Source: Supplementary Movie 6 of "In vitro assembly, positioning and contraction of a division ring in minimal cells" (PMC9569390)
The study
The authors rebuild parts of the Escherichia coli division machinery (FtsZ, its membrane anchor FtsA, and the Min proteins) inside giant lipid vesicles, using either purified proteins or cell-free protein synthesis. There are no living cells.

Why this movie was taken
It tests the FtsZ-FtsA part alone, with no Min proteins, when both proteins are made inside the vesicles from DNA templates (1 nM ftsA, 3 nM ftsZ) by the PURE cell-free system, with 50 g/L Ficoll70 as crowder. Green is FtsZ-G55-Venus-Q56, FtsZ carrying the fluorescent protein Venus inserted within its sequence; FtsA and the membrane are not labelled. Single panel, a field of vesicles of various sizes, confocal; probably a maximum projection of a Z-stack, though this is not stated for this movie. Recording began after 10 min at 37 °C. The printed clock (hh:mm:ss) runs from 00:00:00 to 01:26:20 over 260 frames, about 20 s apart. Scale bar 20 µm.

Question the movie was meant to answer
How do the amount, location and arrangement of FtsZ in the vesicles change, if at all, during expression, and does this differ between vesicles?

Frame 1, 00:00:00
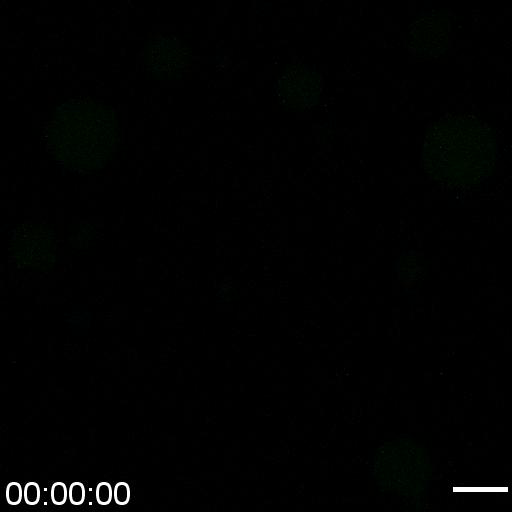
Each lipid vesicle is a closed gene-expression reactor. The PURE machinery inside it transcribes and translates ftsA and ftsZ, so the division proteins must accumulate from DNA rather than being supplied. In E. coli, FtsZ is a tubulin-like GTPase whose GTP-bound subunits join into treadmilling protofilaments. FtsA, an actin homologue, binds FtsZ's C-terminal tail and holds the filaments on the membrane through an amphipathic helix. Ficoll crowding generally favours filament bundling. With no Min proteins to position the filaments, the experiment asks what FtsZ and FtsA do alone as their levels rise, and whether every vesicle behaves alike.

After about 10 min at 37 °C, expression has yielded very little fluorescent FtsZ: the vesicles, roughly 8 to 26 µm across, are barely visible until brightened sixteenfold. The weak signal fills each lumen, with no clear membrane rim, filament or cluster, consistent with FtsZ still dilute and soluble, probably below the level needed to assemble. Part of it may be background from the PURE mix, and Venus must mature before it reports new protein. Larger vesicles look brighter, but if this is a projection, their greater depth could explain that without more FtsZ per volume. Compression would hide fine structure at this level.

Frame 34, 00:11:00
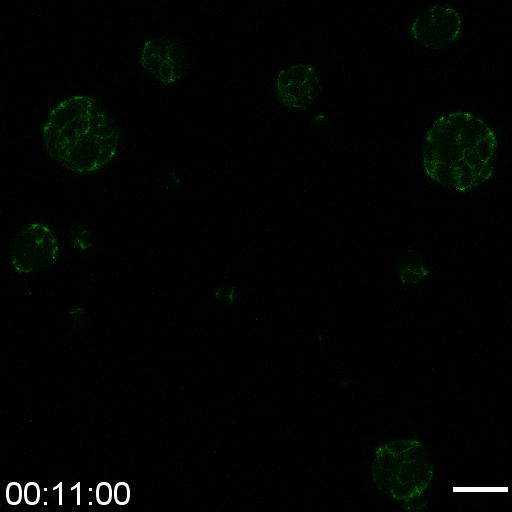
Newly made FtsZ has passed from soluble protein to membrane-associated polymer, and the vesicles now carry cytoskeletal networks. By about 2 min the lumens had brightened and small FtsZ spots dotted the vesicle edges. Over the next few minutes these became short filaments and arcs, and from about 7 min the larger vesicles held a connected mesh that kept thickening.

The signal between strands rises much less than the strands themselves, as expected if FtsZ has passed its critical concentration and further subunits mostly join polymer. The rim position implies that enough FtsA has also been made to anchor filaments, although FtsA is not seen directly. Strands this visible are probably bundles of many protofilaments, favoured by Ficoll.

All the clearly resolved vesicles assemble FtsZ on a similar schedule, but the pattern differs: large vesicles carry branching meshes, while the smallest show only one or two patches or short bundles, probably limited by their membrane area and protein content. One medium-sized vesicle changes outline: its lumen reaches about 25 µm long at 4–7 min, with FtsZ patches at its pointed ends, then rounds to about 20 µm by 11 min. FtsZ may be bending its membrane, or an irregular vesicle may be turning. No ring or sustained constriction is evident.

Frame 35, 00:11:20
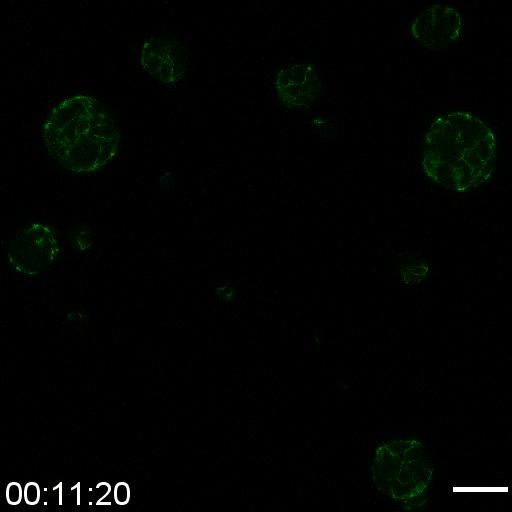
The FtsZ networks essentially hold their pattern over these 20 s, with no clear gain in polymer, no ring and no constriction. In the larger vesicles the main meshes and brightest edge bundles stay in nearly the same places, so these bundles last longer than the interval. That need not mean the subunits are fixed. In living E. coli and on supported membranes, FtsZ exchanges within roughly ten seconds and treadmills at tens of nanometres per second, which would move a filament end by only about half a micrometre here. A bundle could therefore keep its place while its protofilaments turn over, although this movie cannot show exchange directly.

The smallest vesicles look more changed: the one with two patches now seems to hold short strands. Bundle rearrangement or tumbling of the vesicle could explain this, but the finer strands are partly a matter of sharper compression in this frame, so I would not call it new assembly.

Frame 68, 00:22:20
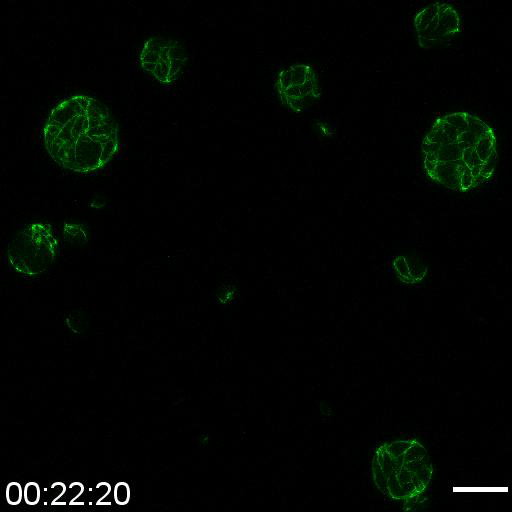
Expression keeps feeding the FtsZ networks: the total signal nearly doubles in these 11 min, and most new protein goes into existing bundles. In the larger vesicles, patchy strands become brighter, longer and more continuous. The gaps between them stay much dimmer, though their signal rises too, from unassembled FtsZ, out-of-focus light or both. Several junctions and a large strand-free gap persist as the mesh fills in, so the network mostly matures in place. Added subunits, end-to-end joining and lateral bundling under Ficoll crowding could all contribute; the movie cannot separate them.

Smaller vesicles change more. One about 12 µm across goes from short strands to a roughly ring-like outline at 12–15 min, passes through triangular and edge-on views in about 3 min, then shows a folded, curved bundle. Changes this fast fit vesicle rotation better than rebuilding, though a bundle longer than the vesicle is wide would also bend along the membrane. This is not clearly a closed division ring, and no sustained constriction follows.

In another vesicle, about 18 µm across, scattered rim patches give way by about 14 min to a dense cluster on one side, with a thinner bundle left along the opposite rim. Patches joining and the vesicle turning could both contribute, so a similar expression schedule still yields different architectures.

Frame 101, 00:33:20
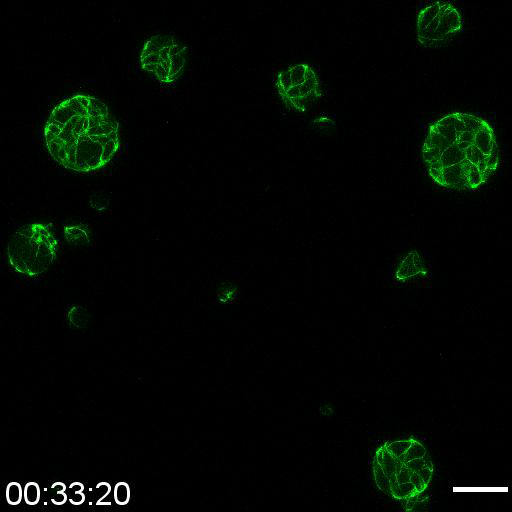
Expression is still supplying FtsZ at a steady rate, adding about half again to the total signal in 11 min, with some of it possibly from Venus maturing. In the larger vesicles strands brighten and link into clearer polygonal meshes, while major junctions and strand-free gaps persist. In one of the two largest, the whole mesh turns by about 10° near 31–32 min without losing its pattern, so its bundles are probably cross-linked and anchored firmly enough to move as one piece, even if their subunits turn over. These two vesicles remain round, so polymer gain alone has not constricted them. In the one-sided vesicle, a strand begins to reach from the dense cluster into the sparse side.

The 12 µm vesicle keeps its looped bundle until about 31 min, then the loop rolls and narrows, giving a triangular outline with bright corners within 2 min. The stages between follow one another smoothly, as expected if tumbling reveals another side of a curved bundle set; FtsZ deforming the membrane is also possible, but the membrane is unlabelled.

The faintest small vesicles gain little in absolute signal but about as much in proportion as the large ones, as expected for the same expression in a smaller volume. At the nominal 1 nM, even a 5 µm vesicle should hold about 40 ftsA copies, so chance absence of DNA is unlikely.

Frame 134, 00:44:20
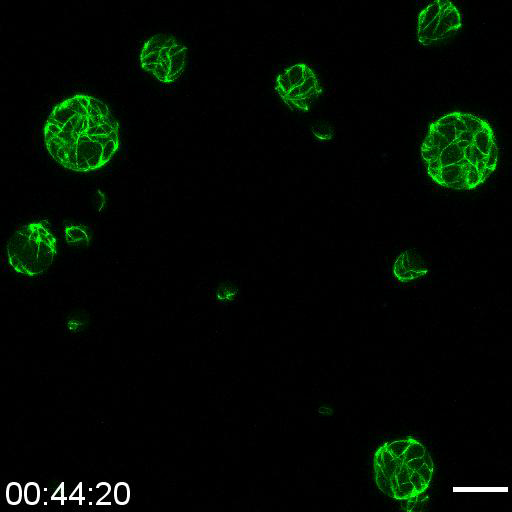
The large vesicles keep their FtsZ networks in place while polymer accumulates as fast as at any earlier time: the total signal rises by almost 40% in 11 min, while the same junctions and gaps persist and strands become brighter and more continuous. Expression, with Venus maturation, therefore seems to be adding protein to an established scaffold, with no ring or constriction. The one-sided network is not quite static: its longest strand now reaches several micrometres into the sparse side, as expected if bundles are still lengthening.

The small vesicles change mostly by turning. In one about 8 µm wide, the bundle passes from one edge, across the middle, to the opposite edge over roughly 9 min, as expected for an anchored patch carried round by a tumbling vesicle. Free rotational diffusion in water would take a few minutes at this size but over an hour at 26 µm, which may also help the large meshes look nearly stationary.

In the 12 µm vesicle, dim signal now rounds out above a bent bundle, so the triangle was more likely a view of the bundles than a deformed membrane. One faint vesicle now shows a clear arc, so low signal did not mean failed assembly.

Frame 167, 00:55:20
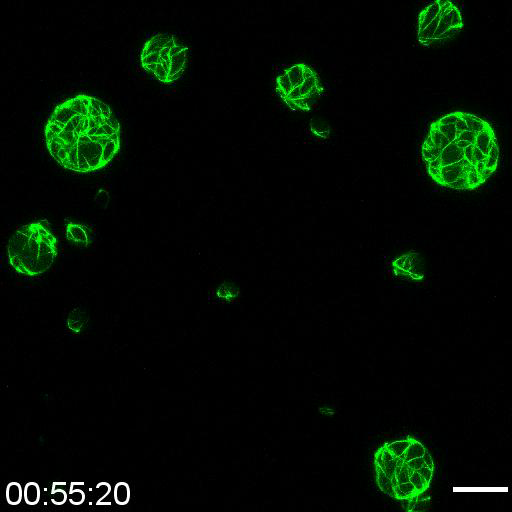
The large FtsZ networks stay in place and keep gaining polymer at an almost unchanged rate, about a quarter more signal in 11 min. In the largest vesicles the same junctions and gaps persist while the strands brighten, as expected if continuing expression, with Venus maturation, adds protein to an established scaffold. Treadmilling may still replace subunits within these bundles, but it isn't remodelling the mesh.

The 12 µm vesicle's bundles alternate between views: a straight-based triangle at 46–48 min, a curved cup by 50–53 min, then a triangle again. This reversal fits a bundle set rocking with its vesicle better than repeated disassembly. In the small vesicle beside the one-sided network, a lens-shaped loop persists as it changes orientation. It could be a tilted ring or two bundles meeting at their ends, and it does not steadily narrow. One of the smallest vesicles also carries a flattened closed loop, about 6 µm long.

Some medium-sized vesicles have angular FtsZ outlines with projecting corners, where stiff bundles might push the membrane outward or simply mark it unevenly.

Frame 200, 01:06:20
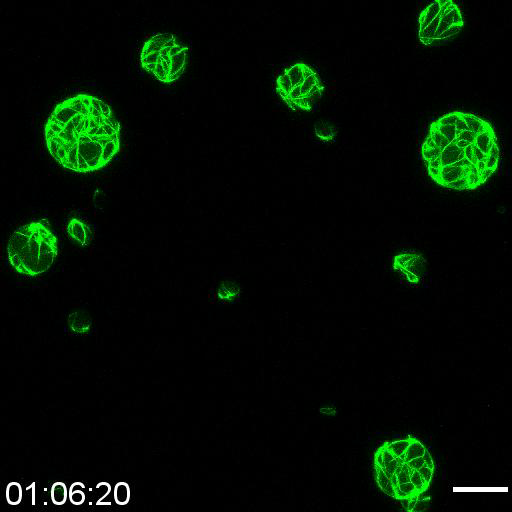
The FtsZ-FtsA system keeps a stable architecture while its polymer goes on growing. In the large vesicles the junctions, gaps and one-sided network persist, yet their signal rises by about another fifth in 11 min, and the small vesicles too dim to saturate mostly gain at their earlier rates. The PURE system is therefore probably still making protein, with Venus maturation perhaps contributing. Bundles lasting this long still need not contain static subunits. One small vesicle is an exception: its FtsZ signal peaked near 44 min and has since fallen by roughly 40%. Its neighbours keep brightening, so bleaching alone is unlikely; drift out of the imaged depth or lost contents could explain it.

In the 12 µm vesicle, the straight basal bundle tilts from about 01:00 and opens by 01:04:40 into a narrow, elongated loop, then partly closes again. The "straight base" was therefore probably a folded or looped bundle seen nearly edge-on, though two strands briefly separating is also possible. The lens-shaped loop beside the one-sided network also turns without steadily narrowing, so neither loop shows constriction.

The angular medium-sized vesicles keep the same projecting corners throughout, so these are stable features of their bundle networks. Whether the membrane itself is pushed out remains unresolved without a membrane label.

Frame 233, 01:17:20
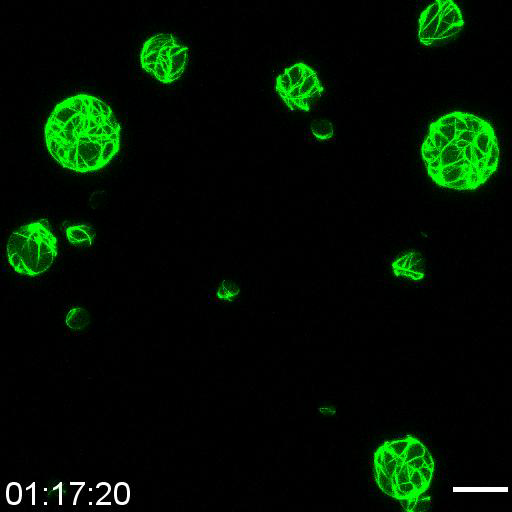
The FtsZ-FtsA networks keep their architecture while still taking up new FtsZ: total signal rises by about 16%, and small vesicles dim enough to escape display saturation rise by about 20–30%. The slower rise of the large ones may therefore partly reflect saturated strands. Their junctions, gaps and one-sided mesh persist, and most visible change of pattern comes from small vesicles turning.

The lens-shaped loop rocks by about 25° until about 01:15, then swings through roughly 50° by 01:17:20, mostly in the last minute, while staying open and similar in width. Thermal rotation of a vesicle about 9 µm across in water could do this, so neither remodelling nor constriction is needed.

In another small vesicle, also about 9 µm across, the FtsZ moves round the edge, appears as a cross at 01:15:20, then as a curved band at the side. It is therefore probably a branched set of bundles rather than a single one, although brief rearrangement is possible. The 12 µm vesicle's basal loop closes and reopens again, which favours a lasting loop seen at changing tilt over strands that separated once.

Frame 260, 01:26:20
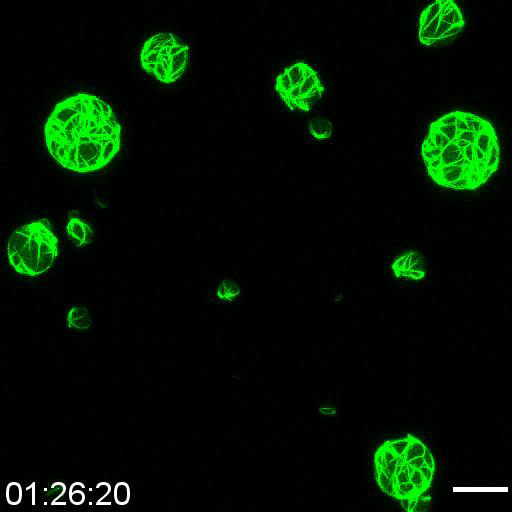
The FtsZ-FtsA system ends the recording as lasting membrane-associated networks that are still gaining polymer, with no sustained constriction. Total signal rises by about 9% in these 9 min. The brightest strands of the large vesicles saturate, but one small, unsaturated vesicle gains as fast as it did in mid-recording, so expression or Venus maturation has not clearly stopped. In the large vesicles the same junctions, gaps and one-sided mesh persist, and more strands now cross the sparse side.

The lens-shaped loop swings upright by 01:20–01:22, tilts back by 01:23:20, then rises again. A dim lobe, perhaps an attached small vesicle, moves round with it. This shared, reversible rocking strongly supports whole-vesicle rotation over bundle remodelling. The 9 µm vesicle with branched bundles repeatedly shows strands meeting at one junction, supporting a branched set rather than one bundle.

In one of the smallest vesicles, FtsZ keeps its flattened closed loop about 6 µm long, possibly a ring seen nearly edge-on. Its length has barely changed over more than half an hour, so it is not visibly contracting. Vesicle size and starting contents therefore probably help set whether similar expression yields meshes, branched bundles or loops.

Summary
Each lipid vesicle makes FtsA and FtsZ from DNA. FtsZ is known to form dynamic GTP-dependent filaments, which FtsA anchors to membrane. At 00:00 little fluorescent FtsZ is present, and it is diffuse. Spots appear at the vesicle edges by about 00:02, then filaments, and from about 00:07 meshes in the larger vesicles, as expected once FtsZ passes its critical concentration and enough FtsA is present.

From 00:11 to 01:26, continuing expression, perhaps with Venus maturation, mainly strengthens existing strands, probably bundles favoured by Ficoll. Main junctions and gaps last from about 00:44 or earlier to the end, although subunits may still exchange; one large mesh even turns slightly as a single piece. Small vesicles carry patches, branched bundles or loops, whose changing appearance mostly fits vesicle rotation. No sustained constriction is seen.

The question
FtsZ signal rises throughout, at a rate that increases until about 00:33 and then stays nearly constant, with only a slight late decline that saturation may explain. It moves from diffuse (00:00) to membrane-associated filaments (00:11:20) and then dense bundle networks (00:44:20 to 01:26:20). Most vesicles gain about 8–10 fold between 00:11 and 01:26, whatever their size; one small vesicle instead peaks near 00:44 and fades. Patterns differ more: the largest carry polygonal meshes, one of about 18 µm becomes strongly one-sided by about 00:14, and smaller ones hold fewer bundles, arcs or loops.

The movie answers this clearly for the sequence, the sustained rise and the variety of patterns, but only partly for absolute amount and cause. Bleaching, saturation, Venus maturation and depth limit quantification. FtsA is unseen, vesicle size may covary with contents, and there is no control without FtsA or Ficoll.

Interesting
1. One medium-sized vesicle is drawn out, with FtsZ at its pointed ends, at 00:04–00:07 and rounds up by 00:11; others develop projecting FtsZ corners by about 00:22, which persist. Stiff bundles may push or bend the membrane. I am moderately sure of the corners but unsure of deformation; a membrane dye with 3D imaging, plus low-osmolarity or high-osmolarity medium to alter tension, would test it.

2. Junctions and the one-sided bias persist for over 40 min, although strands grow into the one-sided vesicle's sparse region from about 00:30. In the study's movie with purified FtsZ and only FtsA expressed, similar meshes mostly dissolve in the larger vesicles within about an hour. Continued FtsZ synthesis, keeping FtsZ in step with FtsA, may be what preserves them here. The persistence is clear; its cause is a guess. Varying the ftsA:ftsZ DNA ratio, with photobleaching recovery to measure exchange, would test it.

3. Without Min proteins, small vesicles show closed loops, including one about 6 µm long that lasts from about 00:44 to the end. Confinement may make bundles close on themselves. In the study's movie with Min proteins, bundles in some large vesicles gather into bands, which is not seen in the large vesicles here. Loops are fairly clear, but true rings are uncertain; fast Z-stacks across many vesicle sizes, with expression measured, would separate size from protein level.

